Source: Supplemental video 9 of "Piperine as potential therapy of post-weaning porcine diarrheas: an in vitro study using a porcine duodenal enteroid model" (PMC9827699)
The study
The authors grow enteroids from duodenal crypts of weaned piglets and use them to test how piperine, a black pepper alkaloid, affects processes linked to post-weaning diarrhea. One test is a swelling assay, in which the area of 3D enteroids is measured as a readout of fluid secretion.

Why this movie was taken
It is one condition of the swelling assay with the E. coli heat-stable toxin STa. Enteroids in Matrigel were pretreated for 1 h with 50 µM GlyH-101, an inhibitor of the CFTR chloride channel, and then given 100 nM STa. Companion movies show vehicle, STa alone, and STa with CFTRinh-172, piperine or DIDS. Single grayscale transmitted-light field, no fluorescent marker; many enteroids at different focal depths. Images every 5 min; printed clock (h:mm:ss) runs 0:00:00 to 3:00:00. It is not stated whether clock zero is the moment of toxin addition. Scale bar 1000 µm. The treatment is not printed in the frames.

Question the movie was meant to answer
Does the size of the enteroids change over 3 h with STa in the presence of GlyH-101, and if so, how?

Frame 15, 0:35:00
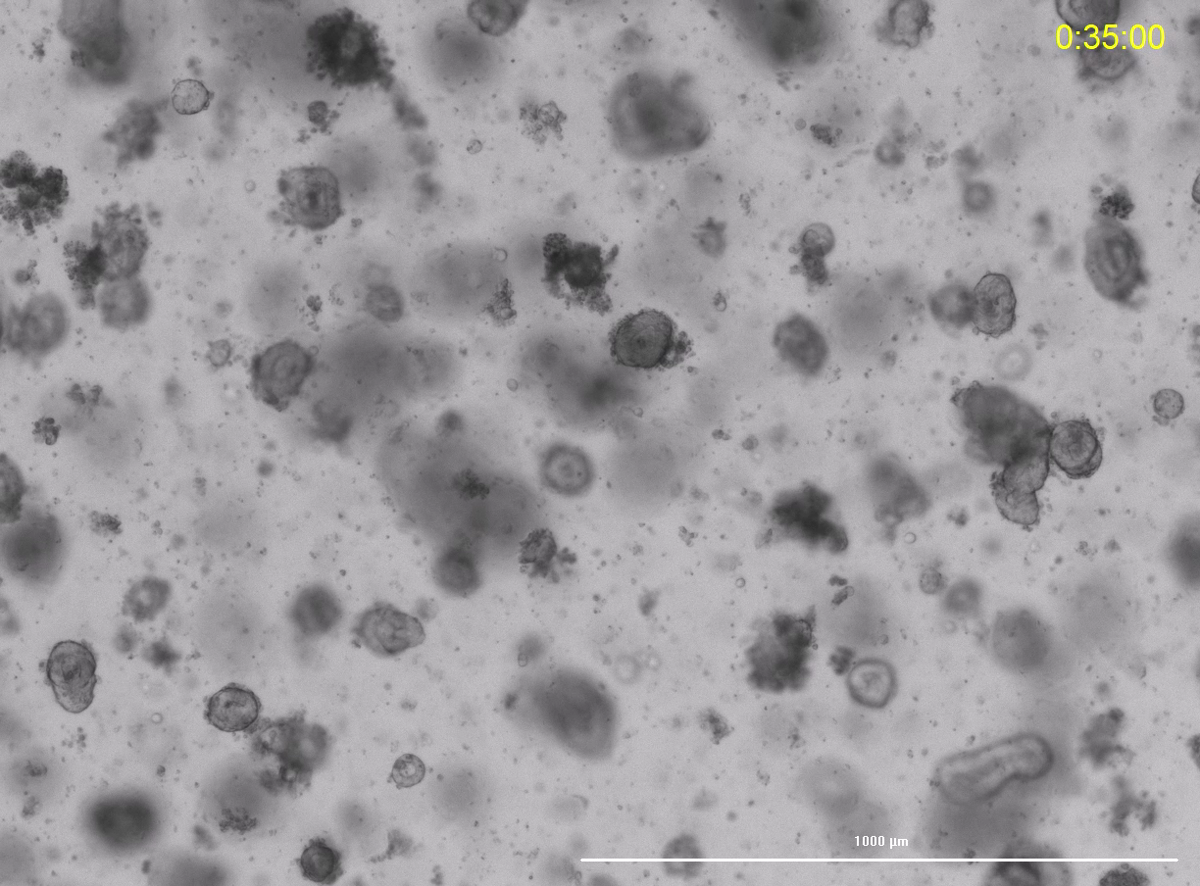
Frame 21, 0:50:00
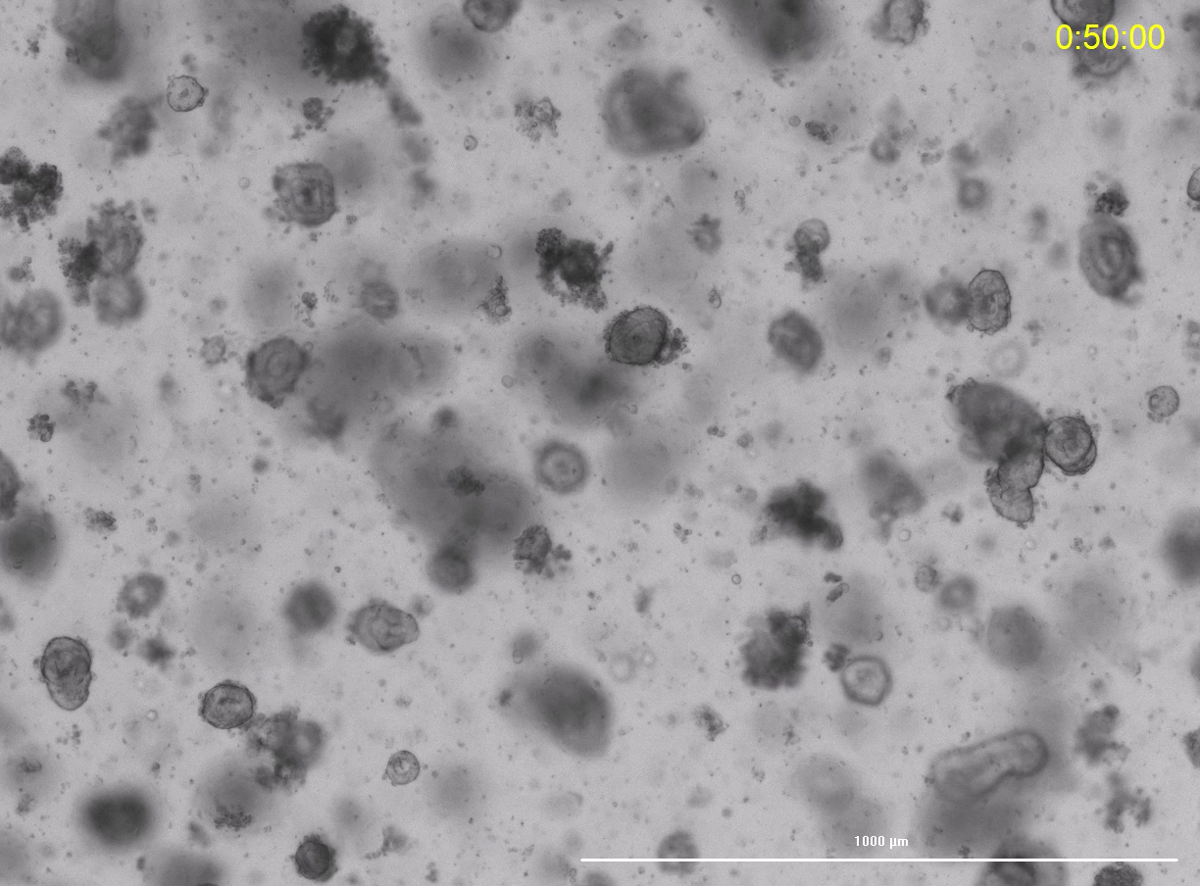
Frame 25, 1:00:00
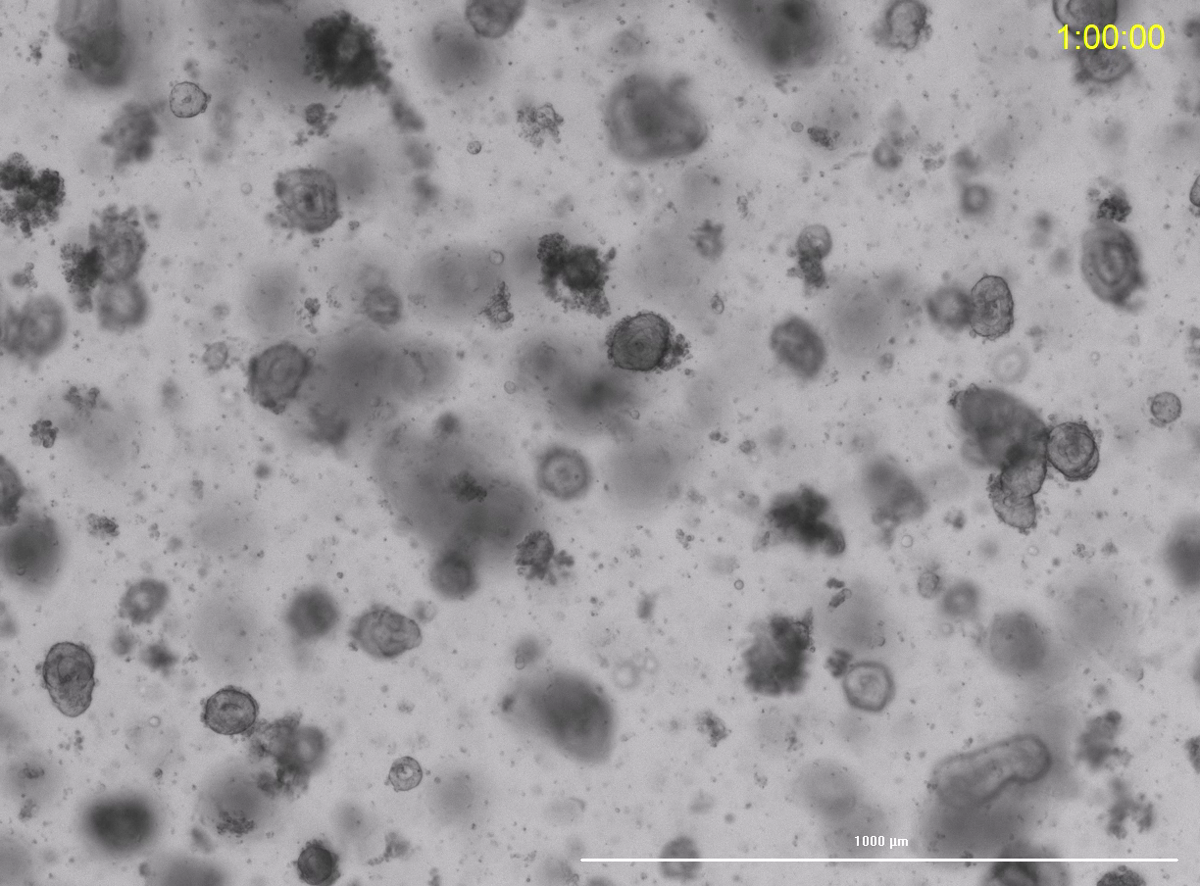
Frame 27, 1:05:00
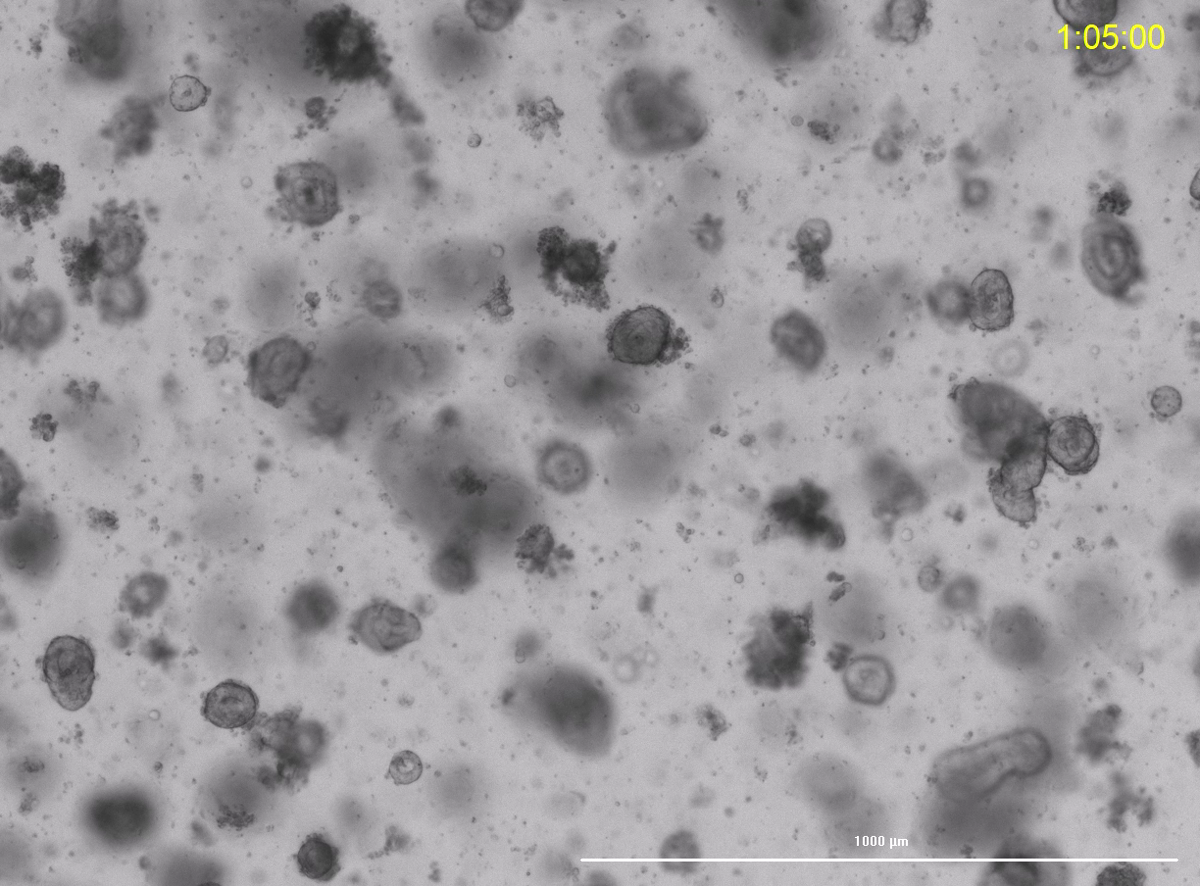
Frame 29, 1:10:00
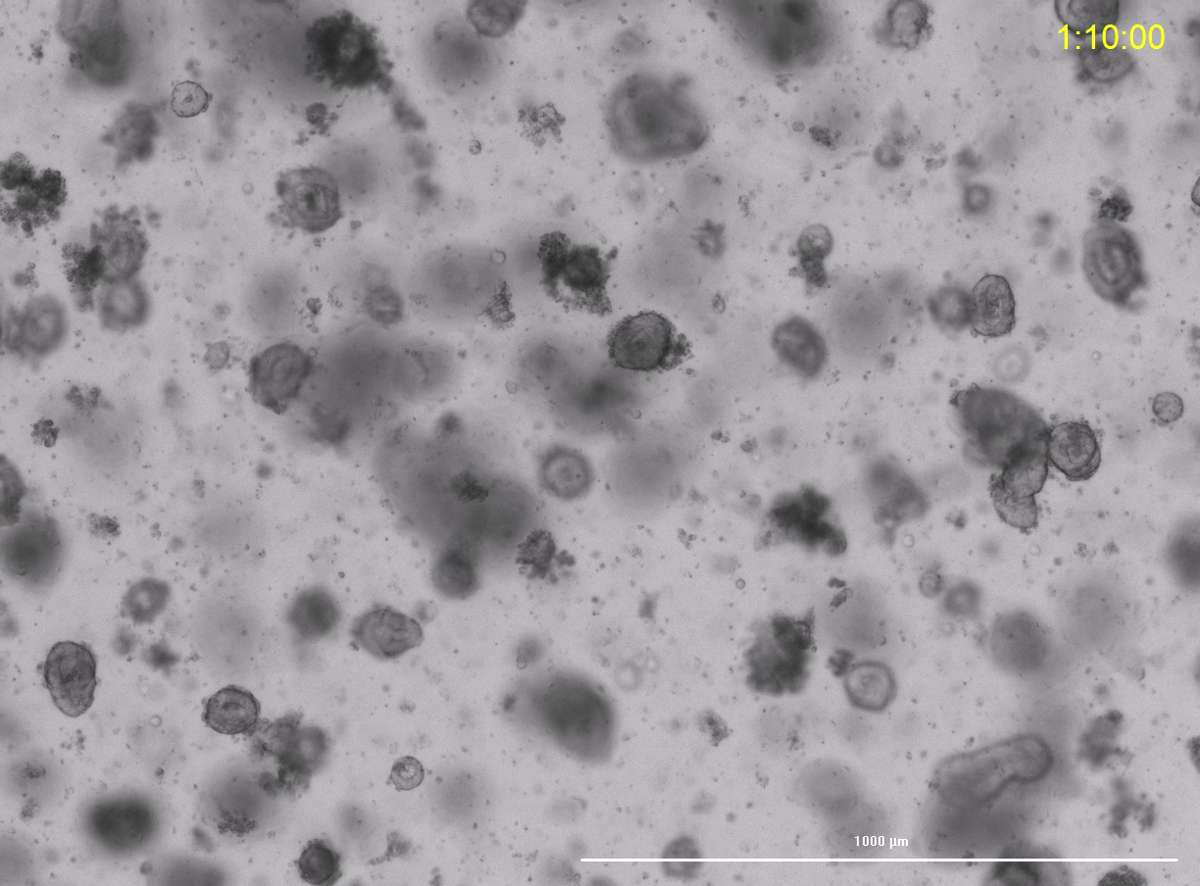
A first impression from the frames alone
The whole enteroid population becomes optically denser without matching growth. Seen: from about 0:35-1:00 onward, enteroids of different shape and depth let steadily less light through, while small debris stays sharp and their outer size changes by only a few percent. The notes put the median loss of light through sharp enteroids at about a fifth by 3:00. They find no comparable general darkening with vehicle, STa alone or forskolin plus GlyH-101. Known: channel block alone does not predict greater opacity. Inference: the STa plus GlyH-101 combination may put cells in a more light-scattering state (granular cytoplasm, dense mitochondria, condensed or dying cells) or fill lumens with mucus or shed cells. STa-driven cGMP with anion exit closed could leave secreted mucus poorly hydrated and dense. Compound building up in the tissue is another option. A fluid-secretion readout based on area would miss all of these.

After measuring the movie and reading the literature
Gut mini-organs darken in one treated well
In the one filmed well given a bacterial diarrhoea toxin plus the drug GlyH-101, 21 of 67 measured dark objects (mostly pig gut mini-organs) became clearly darker over three hours, against 3 of 342 in five comparison wells; the cause was not tested.

The tests that would settle the cause are missing: there is one STa+GlyH-101 well, no GlyH-101-alone well, no dead-cell dye and no mucin stain. STa+piperine was not opened. What follows is a description of one well against five.

Pig duodenal enteroids given STa after GlyH-101 barely swell, and the paper reads this as blocked fluid secretion. The tissue does not simply stay the same. After registration and normalisation to clear gel, 21 of 67 dark objects gained more than 0.1 OD units by 3 h and 8 gained more than 0.2; the median gain was 0.06. In 18 enteroids picked by hand, and so biased, all darkened inside, by a median of 0.145, with half-maximum area near 1.01-fold on imperfect outlines. In the 21, half the change was reached by about 95 min and it levelled off near 150 min.

It is not a property of every enteroid: a few changed by 0.03 or less. Nor is debris a perfect control: six clumps or specks stayed flat, but three clumps darkened by 0.05 to 0.17. Fine-debris sharpness rose during the first 30 min in every movie and was steady afterwards, while the background held. Most of the darkening came after that, so lighting and focus are poor explanations.

In five comparison wells 3 of 342 objects passed the same cut: none with vehicle, STa or forskolin+GlyH-101, one with STa+CFTRinh-172, two with STa+DIDS. STa+DIDS matters because the paper scores it as equally blocked. Forskolin+GlyH-101 had the same drug dose, but swelling clears enteroids and could hide darkening. So neither blocked swelling nor GlyH-101 alone looks sufficient, if wells were dosed as stated.

Two ring-shaped enteroids lost their bright lumens and others blackened from the middle, while rims darkened too. That fits denser cells, filled lumens or both. My leading, untested reading is drug-related injury or shedding (about 40%). Earlier work cited in PMC9849171 calls GlyH-101 cytotoxic above 10 uM, but at 24 h. A one-well peculiarity is close behind (30%); dense secretion (13%) and drug uptake (10%) remain open.

The paper measured area only. Fig. 7 prints this same field at 3 h without a starting image or comment. Judging organoid damage from brightfield appearance is an established idea, and an imperfect one. In a limited search I found no report of this combination. In this one well, "inhibited swelling" may reflect unhealthy tissue as well as channel block; replicates and stains would decide.

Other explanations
1. A peculiarity of this single well (dosing, precipitation, batch health), about 30%. For: one well; GlyH-101 behaves differently with forskolin. Against: background steady, sharpness steady after 30 min. Not excluded.
2. Dense lumen contents (mucus or protein secreted after STa without fluid), about 13%. For: greyed lumens, centre weighting. Against: not in STa+DIDS; rims darken too, e.g. object 19 outer shell 0.40 to 0.60. Not excluded.
3. Drug uptake or precipitation in tissue, about 10%. For: slow, saturating; some clumps darken as well (2, 3, 5). Against: forskolin+GlyH-101 at the same dose reaches at most +0.093 over all picked objects; unswollen ones there were not picked separately. Six other clumps stay flat.
4. Compaction, lumen collapse or thickening along the viewing axis, about 5%. For: greyed rings; half-maximum area falls in some (33: 0.85, 13: 0.87, 20: 0.88). Against: median area about unchanged and summed OD x1.5 (inflated by merged contours).
5. Focus or exposure artefact, about 2%: could contribute to the first 30 min only.

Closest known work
Nearest opened: PMC9849171. Same drug at 50 uM, with off-target effects shown (store-operated calcium entry, ENaC) and earlier cytotoxicity and mitochondrial reports cited (Melis 2014, Kelly 2010; neither opened). Differs: cell lines and oocytes, no STa, no optical readout. Left as new: only that enteroids in one STa+GlyH-101 well darken over 3 h.
PMC9827699 (opened, source): same movie and endpoint image; area only.
PMC9645660 OrganoID (opened in part): brightfield shape features set against propidium iodide death in drug-treated tumour organoids; the passages returned did not use opacity.
PMC8724556 (opened in part): brightfield shape and texture class organoids as live or dead, with only 61% agreement with a dead-cell dye, so appearance is an imperfect sign of death.
PMC10060271 OrBITS (opened): no match for dark, opaque or dense.
PMC9079111 (abstract only): extruded dead cells lie in intestinal organoid lumens and stain with propidium iodide.
PMC11383163 (abstract only): linaclotide stimulates duodenal bicarbonate secretion without CFTR.

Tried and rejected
Exposure, display scaling, drift and focus as the main cause. A first, coarser segmentation gave the same ranking but less separation: median +0.049 here against +0.004 to +0.012 in four movies; above +0.05: 49% here, 8, 2, 15 and 8% there. That any blocked STa well darkens: not so in STa+DIDS, though some lumens open there and I did not measure its swelling. That GlyH-101 alone suffices: not so in forskolin+GlyH-101, where clearing by swelling could mask darkening (35% of objects clear by more than 0.05, which also shows that the method sees change of either sign). The largest single gains elsewhere are +0.15 (STa+CFTRinh-172) and +0.17 (STa+DIDS). Object-level p values below 1e-8 compare single wells and do not test a treatment. Withdrawn from my first draft: "clumps and debris did not follow"; some did.

